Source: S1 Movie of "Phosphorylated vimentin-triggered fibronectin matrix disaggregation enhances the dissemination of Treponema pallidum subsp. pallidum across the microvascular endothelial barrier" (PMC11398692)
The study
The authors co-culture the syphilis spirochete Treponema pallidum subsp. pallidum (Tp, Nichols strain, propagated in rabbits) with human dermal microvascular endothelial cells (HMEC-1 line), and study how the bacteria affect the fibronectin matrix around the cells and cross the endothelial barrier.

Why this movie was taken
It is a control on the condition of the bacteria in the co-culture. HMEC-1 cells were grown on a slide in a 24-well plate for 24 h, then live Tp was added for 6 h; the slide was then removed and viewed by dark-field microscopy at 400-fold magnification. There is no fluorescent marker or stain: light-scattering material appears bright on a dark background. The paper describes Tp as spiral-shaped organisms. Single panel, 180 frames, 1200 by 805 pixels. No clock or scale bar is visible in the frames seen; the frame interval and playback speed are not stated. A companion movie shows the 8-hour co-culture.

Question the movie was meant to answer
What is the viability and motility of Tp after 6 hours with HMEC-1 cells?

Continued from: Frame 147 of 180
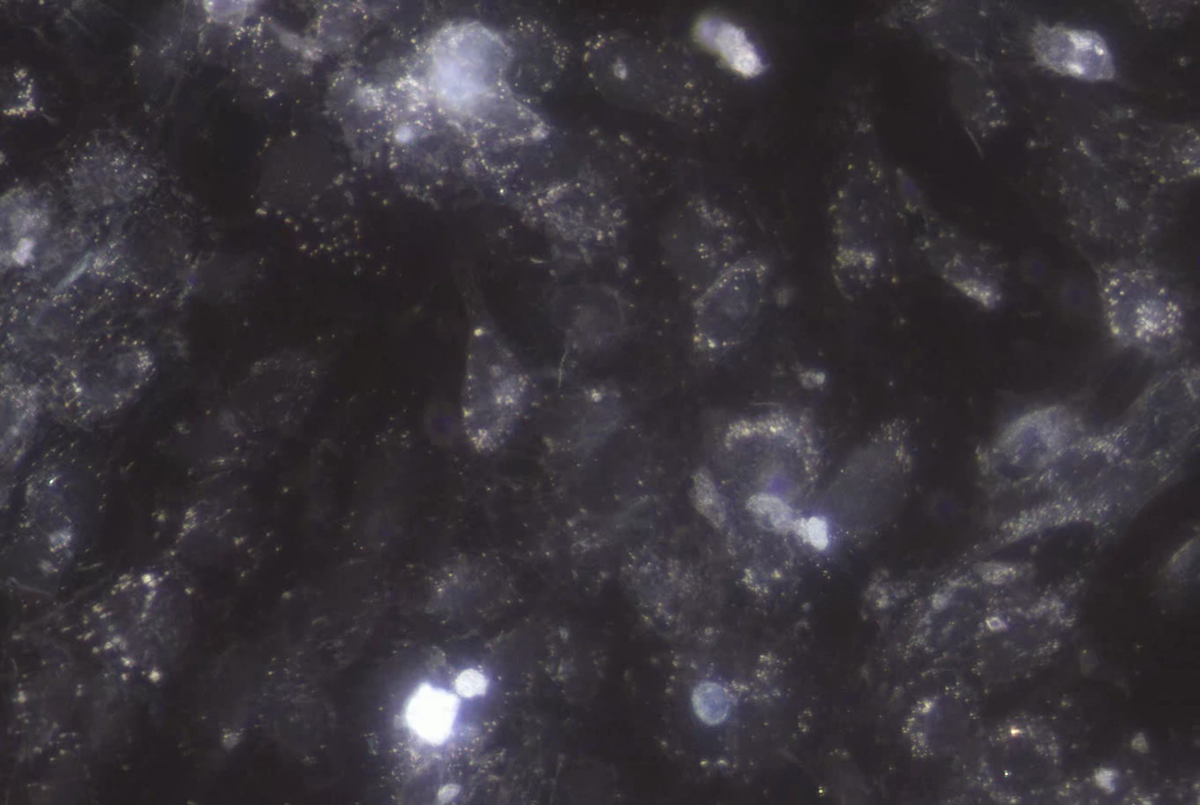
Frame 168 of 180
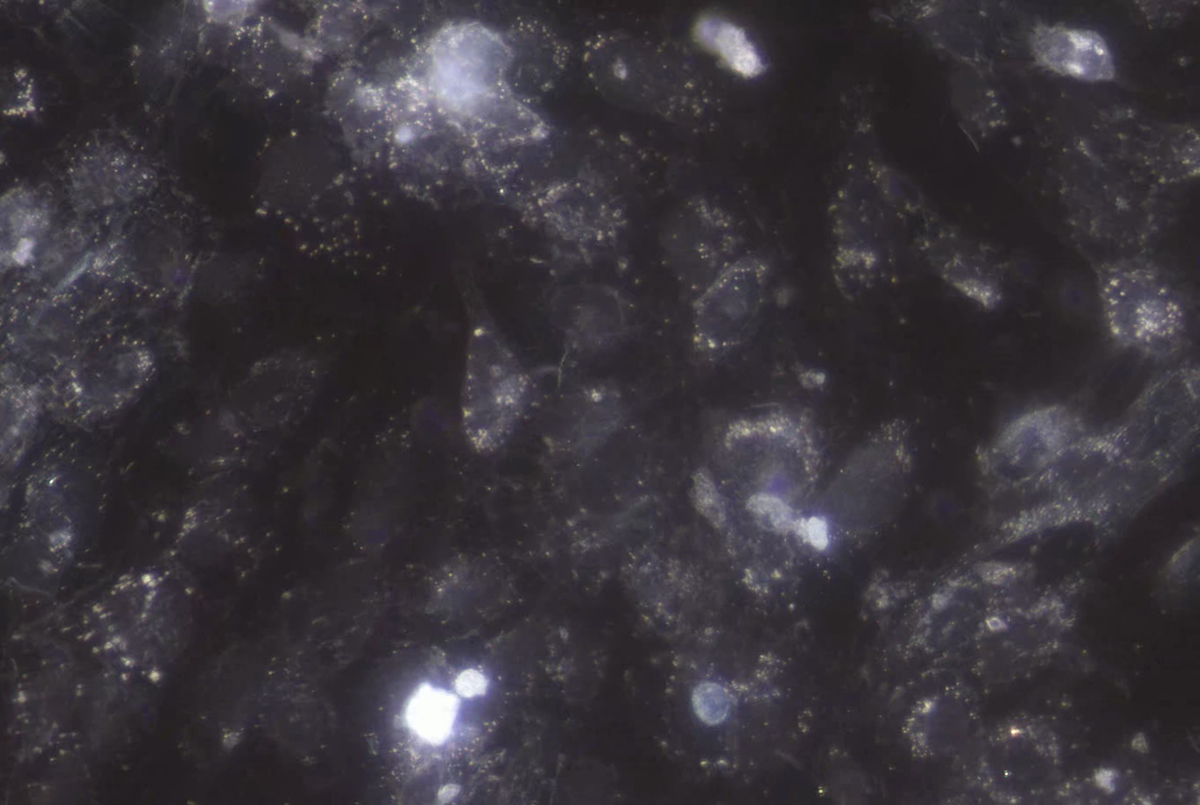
The likely treponeme near the upper-right cells keeps creeping with the medium and ends about six degrees more oblique. Both its ends shift the same way, while out-of-focus particles travel several times as far, so flow still accounts for the travel. Its shallow bend nearly disappears around frames 153 to 155 and then returns. That fits a flexible body worked by its periplasmic flagella, but a tilt through focus could also hide and expose an existing curve.

The thread beside the teardrop-shaped cell remains held and barely flexes. The faint strand that drifted across it now lies on its downstream side, between it and the teardrop-shaped cell, and looks clearer. Because it arrived from the other side, it is loose material in the medium, possibly another bacterium, and not a fixed cell fibre joining the two.

The tethered thread above the cell with a crescent of granules and the short thread near the left margin end displaced slightly to opposite sides, so their movements are not locked together at every moment. The endothelial cells remain spread, with no new rounding. Bacterial viability remains plausible, but this interval shows no directed swimming or resolved coil rotation.

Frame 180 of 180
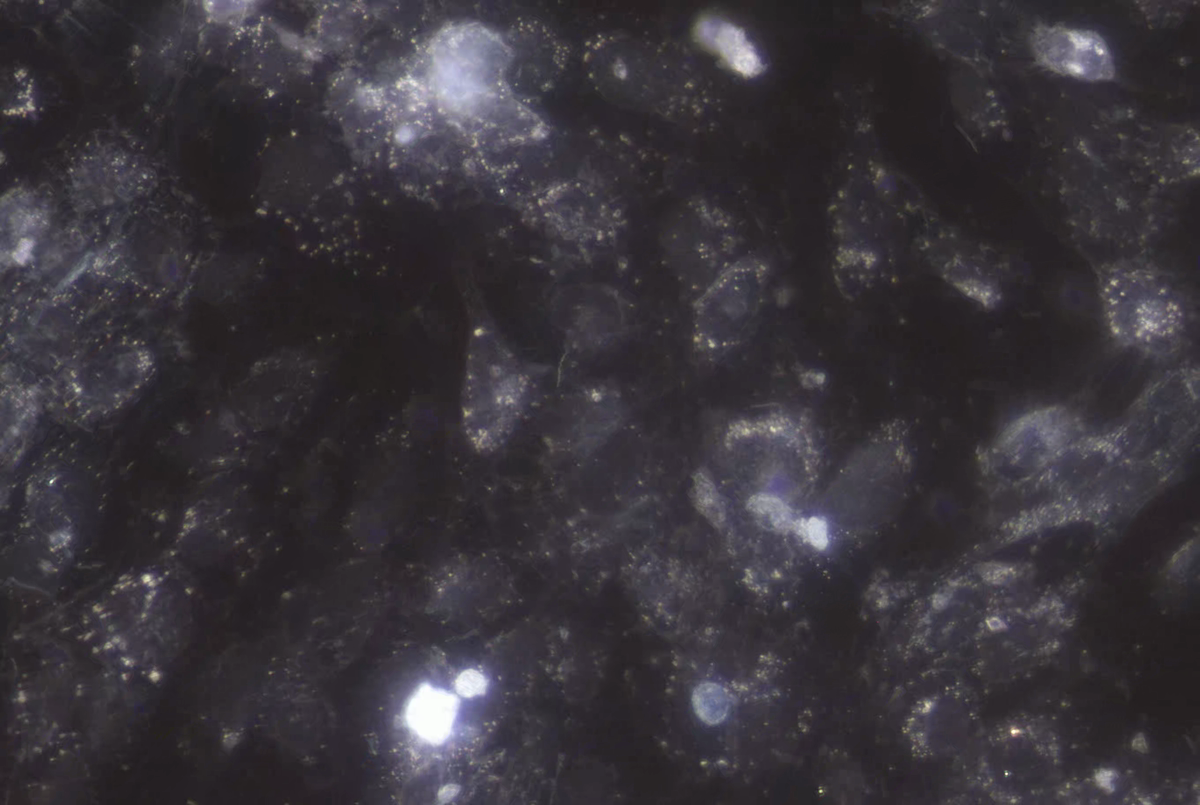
The likely treponeme near the upper-right cells stays at almost the same site, steepens briefly around frames 171 to 174 and then leans back to nearly its earlier posture. It ends with its shallow bend and visible length little changed. The brief turn could be flagella-driven, but Brownian rotation or a small sway of the fluid would also suffice. Out-of-focus particles in the medium continue their slow drift.

The thread beside the teardrop-shaped cell remains held with little flexing, while the faint strand continues downstream, away from it. The contrast between a strand carried past and a thread left in place supports attachment of the latter.

The endothelial cells remain spread to the end, with no visible new rounding. Across the movie, several slender threads of similar form bend, turn or swing, which is compatible with live treponemes after six hours. However, much of the swinging is shared with distant particles and much of the travel follows the drift, so these movements are weak proof of energized flagella. Directed swimming and coil rotation were not resolved.

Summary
*Treponema pallidum* moves by turning periplasmic flagella against its flexible cell body, which requires energized motors, while surface adhesins can hold it to endothelial cells or their matrix. The frame interval is unknown, so times are frame numbers. From frame 1 to 180 the HMEC-1 cells kept their outlines and granule patterns, with no visible new rounding.

Slender threads, likely treponemes, behaved in two ways. Some drifted. One near the upper-right cells travelled about two body lengths with the medium, turning sharply (40 to 43), straightening by 63, pivoting to a steep posture (80), leaning back (103), steepening again (147) and ending oblique with a shallow bend (180). Others were held. The thread beside the teardrop-shaped cell stayed at one site and flexed slightly. A thread above the cell with a crescent of granules kept its upstream end fixed while its free end swung, most clearly at about 85 to 100 and 116 to 147; a short thread near the left margin did likewise. Suspended particles drifted one way throughout and also swayed sideways.

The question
The movie answers this partly. Repeated bending and turning after six hours is compatible with viable, motile treponemes; in other cultures, motility is a good indication of *T. pallidum* viability (PMC8545124). Here, however, travel follows the drifting medium, and the sideways swings of two tethered threads rise and fall with each other and with distant particles, so fluid movement explains much of them. The upper-right thread's changes of angle (40 to 43, 67 to 76) and the crescent thread's return swing (138 to 147) match that sway poorly and are the best candidates for self-driven movement, although local flow, recoil or rotational diffusion could produce them. Even with every frame examined, no directed swimming or travelling coil wave was resolved; video compression may hide fast, faint rotation. Too few bacteria can be identified to estimate a viable fraction, and there is no killed-bacteria comparison.

The companion 8-hour movie shows threads swinging through tens of degrees about a held end without the widespread drift seen here. The two I compared there did not fluctuate together, which makes it stronger evidence of individual movement.

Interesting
First, the upper-right thread travels about half as far as two out-of-focus particles. A compact speck in sharper focus also travels only a little over half as far, so slower fluid near the cell surface is a good explanation and slipping adhesion is not required. I have moderate confidence. Tracking live and heat-killed bacteria alongside beads at known depths would test this.

Second, held threads stay while the medium, and a faint strand that drifts past one of them (about 108 to 180), move on. Attachment is likely, with moderate confidence; that these threads are bacteria is less certain. Labelling *Treponema* and fibronectin, then blocking adhesins, would test it.

Third, distant held threads swing to the same side around frames 85 to 103 and two of them swing back by 124, but the thread above the crescent cell and the short left thread end displaced to opposite sides by 168. The shared part is probably fluid sway, and the unshared part might be flagellar. High-speed, higher-magnification imaging in still medium, with and without a proton-gradient uncoupler, could separate them.

